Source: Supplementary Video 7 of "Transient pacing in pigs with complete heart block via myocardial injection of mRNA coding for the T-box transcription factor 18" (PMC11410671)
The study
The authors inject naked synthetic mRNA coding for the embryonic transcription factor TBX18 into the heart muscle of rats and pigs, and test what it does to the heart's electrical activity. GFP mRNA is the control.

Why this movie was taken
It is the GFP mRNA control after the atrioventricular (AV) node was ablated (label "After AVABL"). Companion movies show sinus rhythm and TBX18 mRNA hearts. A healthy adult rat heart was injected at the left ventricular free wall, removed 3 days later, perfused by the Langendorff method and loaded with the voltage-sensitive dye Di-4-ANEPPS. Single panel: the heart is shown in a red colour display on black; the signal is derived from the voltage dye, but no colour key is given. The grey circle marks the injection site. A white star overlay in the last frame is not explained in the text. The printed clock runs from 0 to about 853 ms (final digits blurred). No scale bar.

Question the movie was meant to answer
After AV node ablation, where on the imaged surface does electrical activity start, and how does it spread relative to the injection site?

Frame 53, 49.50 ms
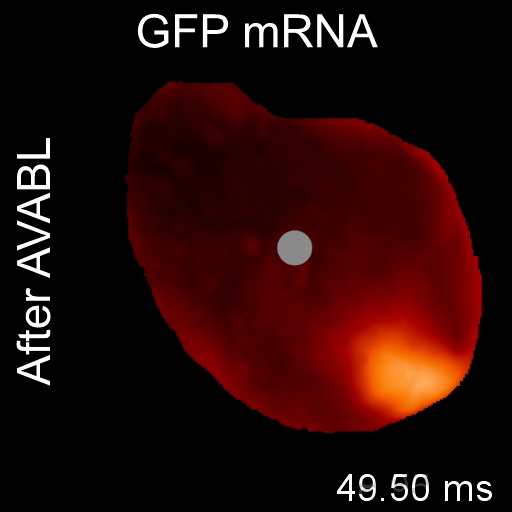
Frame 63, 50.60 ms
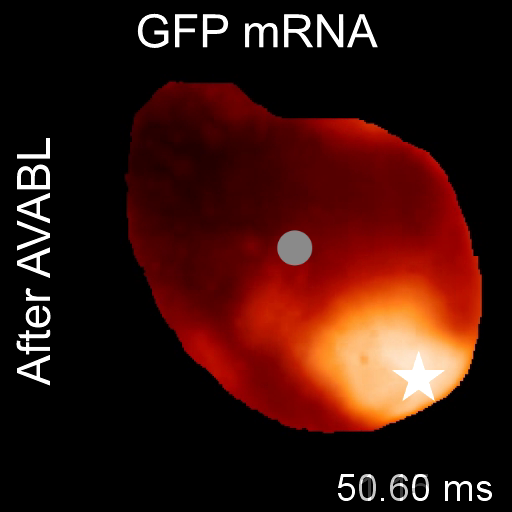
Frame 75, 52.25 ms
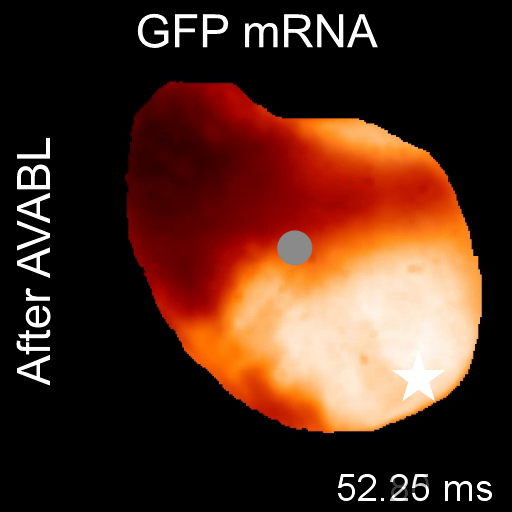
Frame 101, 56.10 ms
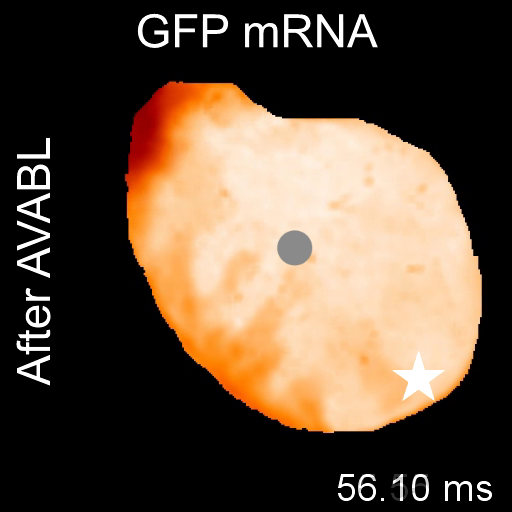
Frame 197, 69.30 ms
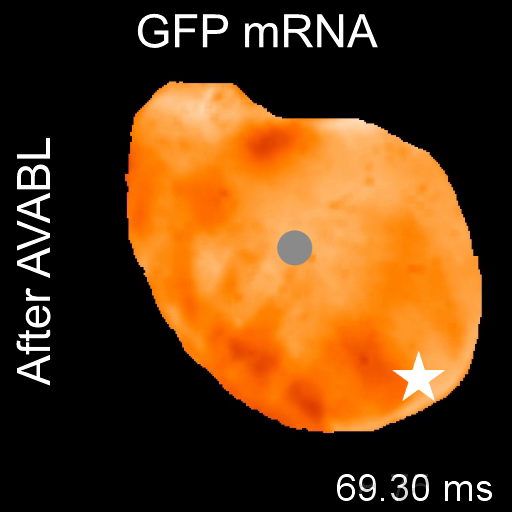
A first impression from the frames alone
The slow rhythm after AV node ablation leaves by the normal sinus exits, not by a ventricular focus. Seen: both beats, about 572 ms apart, surface first at the star, then at the patch and the margins, and reach the GFP mRNA site about 3 ms after the star. The earlier notes report nearly the same map in the companion sinus recording. Established: an idioventricular muscle focus normally gives a changed map and slower spread. Inference: the driver lies above the bundle branches (AV junction or His), or some atrial conduction persists. The star would then mark a conduction-system exit, not a pacemaker. This matters for the control, because the TBX18 heart is compared with a preserved His-Purkinje rhythm.

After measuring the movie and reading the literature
Ablated control heart still uses normal wiring
In one control rat heart after AV node ablation, both filmed beats spread almost as in normal rhythm but at about 60% of the rate, and a flash at the upper (probably atrial) edge follows each beat by about 30 ms, which fits, but does not prove, a junctional rhythm that also drives the atria backwards.

When the AV node is destroyed, the ventricles need a substitute pacemaker. One in muscle spreads slowly from cell to cell; one in the junction or His bundle still uses the fast wiring and surfaces at the usual exits. No recording here can prove which: there is no His electrogram, one heart and two beats. Within that limit the first reader's observation holds.

In 2 of 2 beats activation starts at the star, reaches the injection site about 3.5 ms later and covers the surface in 7.6 ms. Against the sinus movie, 4 of 4 beat pairs give r 0.97-0.99. The other heart in sinus gives only 0.74-0.81, and the ablated TBX18 heart about -0.2 with twice the spread time, so the measure can see both individuality and change. The match is not perfect: residuals (0.3-0.5 ms) exceed sinus variation (0.25 ms), and one margin leads by about 1 ms more.

The paper already reports this. It names a Purkinje origin, says ablated GFP hearts show no change from sinus, plots both maps, and calls the escape in living controls junctional. The finding is real but mostly not new.

What is not described, in the passages and figures opened, is the upper edge. In sinus it flashes about 42 ms before the ventricle. After ablation nothing comparable precedes either beat; it flashes about 30 ms after both, peaks 572 ms apart. A scan of the whole border places the fast rise in the sector of the sinus flash in 2 of 2 beats. The same scan counts against certainty: the right margin also rises slowly in beat 2, sinus margins rise up to 0.12, and a large slow swell crosses the lower left in diastole. The ECG shows no separate P wave at 3 of 3 beats.

The simplest reading is a junctional rhythm driving ventricles forwards and atria backwards. That the strip is atrium, and that its flash is retrograde, is inferred. A fascicular focus, chance atrial timing or an edge artefact remain possible.

If right, the consequence is modest. Complete block is not demonstrated in this one control recording, whereas the one TBX18 recording looks dissociated. The focal TBX18 map is unaffected, and nothing follows for the other GFP hearts, which are not shown. Backward conduction with complete forward block occurs in 5 of 42 patients (PMC7252768), so only the instance is new.

Movie clock and ECG bar disagree by about 1.67, so milliseconds are provisional. Atrial and His electrodes in several GFP hearts would settle it.

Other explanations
1. Slow atrial rhythm still conducted forwards, about 0.08. For: identical map. Against: no comparable flash before 2 of 2 beats, no P before 3 of 3 QRS.
2. Ventricular, fascicular or distal Purkinje focus near the star, about 0.15. For: earliest surface point is there, margin timing shifts by 1 ms. Against: upper right margin and patch light separately as in sinus; the 1 muscle-like focus filmed (Video 9) gives a very different map.
3. Independent atrial beats that by chance follow both ventricular beats, about 0.1. For: only 2 beats, possible averaging. Against: peaks 572 ms apart, equal to the ventricular cycle.
4. Edge flash as motion, scatter or slow repolarisation, about 0.2. For: other borders rise by 0.06-0.12 and swell in diastole. Against: those are slow and at other angles; this one takes about 6 ms, recurs in 2 of 2 beats, overlaps the sinus atrial sector, and is absent from that sector during sinus repolarisation (0.006, 0.002).
5. Copied or averaged beats: literal copy disfavoured, averaging not excluded.

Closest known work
PMC11410671 (source, passages and figures opened): same recording, states the unchanged map; atrial edge not described.
PMC6502940 (opened, passages): rat complete AV block in vivo, junctional escape 113 against 351 bpm, block proved by dissociated P and QRS. Same escape; there dissociation is shown.
PMC7957598 (opened, passages): mouse sinus maps, mostly apical first exit, 30% at the left margin. Same exit idea, no ablation.
PMC7252768 (opened, passages): backward conduction in 5 of 42 patients with complete forward AV block. Same phenomenon as the edge-flash reading; there tested by pacing.
Left as new: only the 1:1 late atrial-edge flash in this one control recording.

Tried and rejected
Set aside: generic similarity between hearts (other heart r only 0.74-0.81); registration biased by activation (outline-only and unregistered agree); literal copy of beat 2. The beat-2 panel of the footprint figure in a check used a wrong lag and is not relied on; timing was redone on the printed clock. The claim that other margins stay flat was withdrawn after the 72-sector scan.

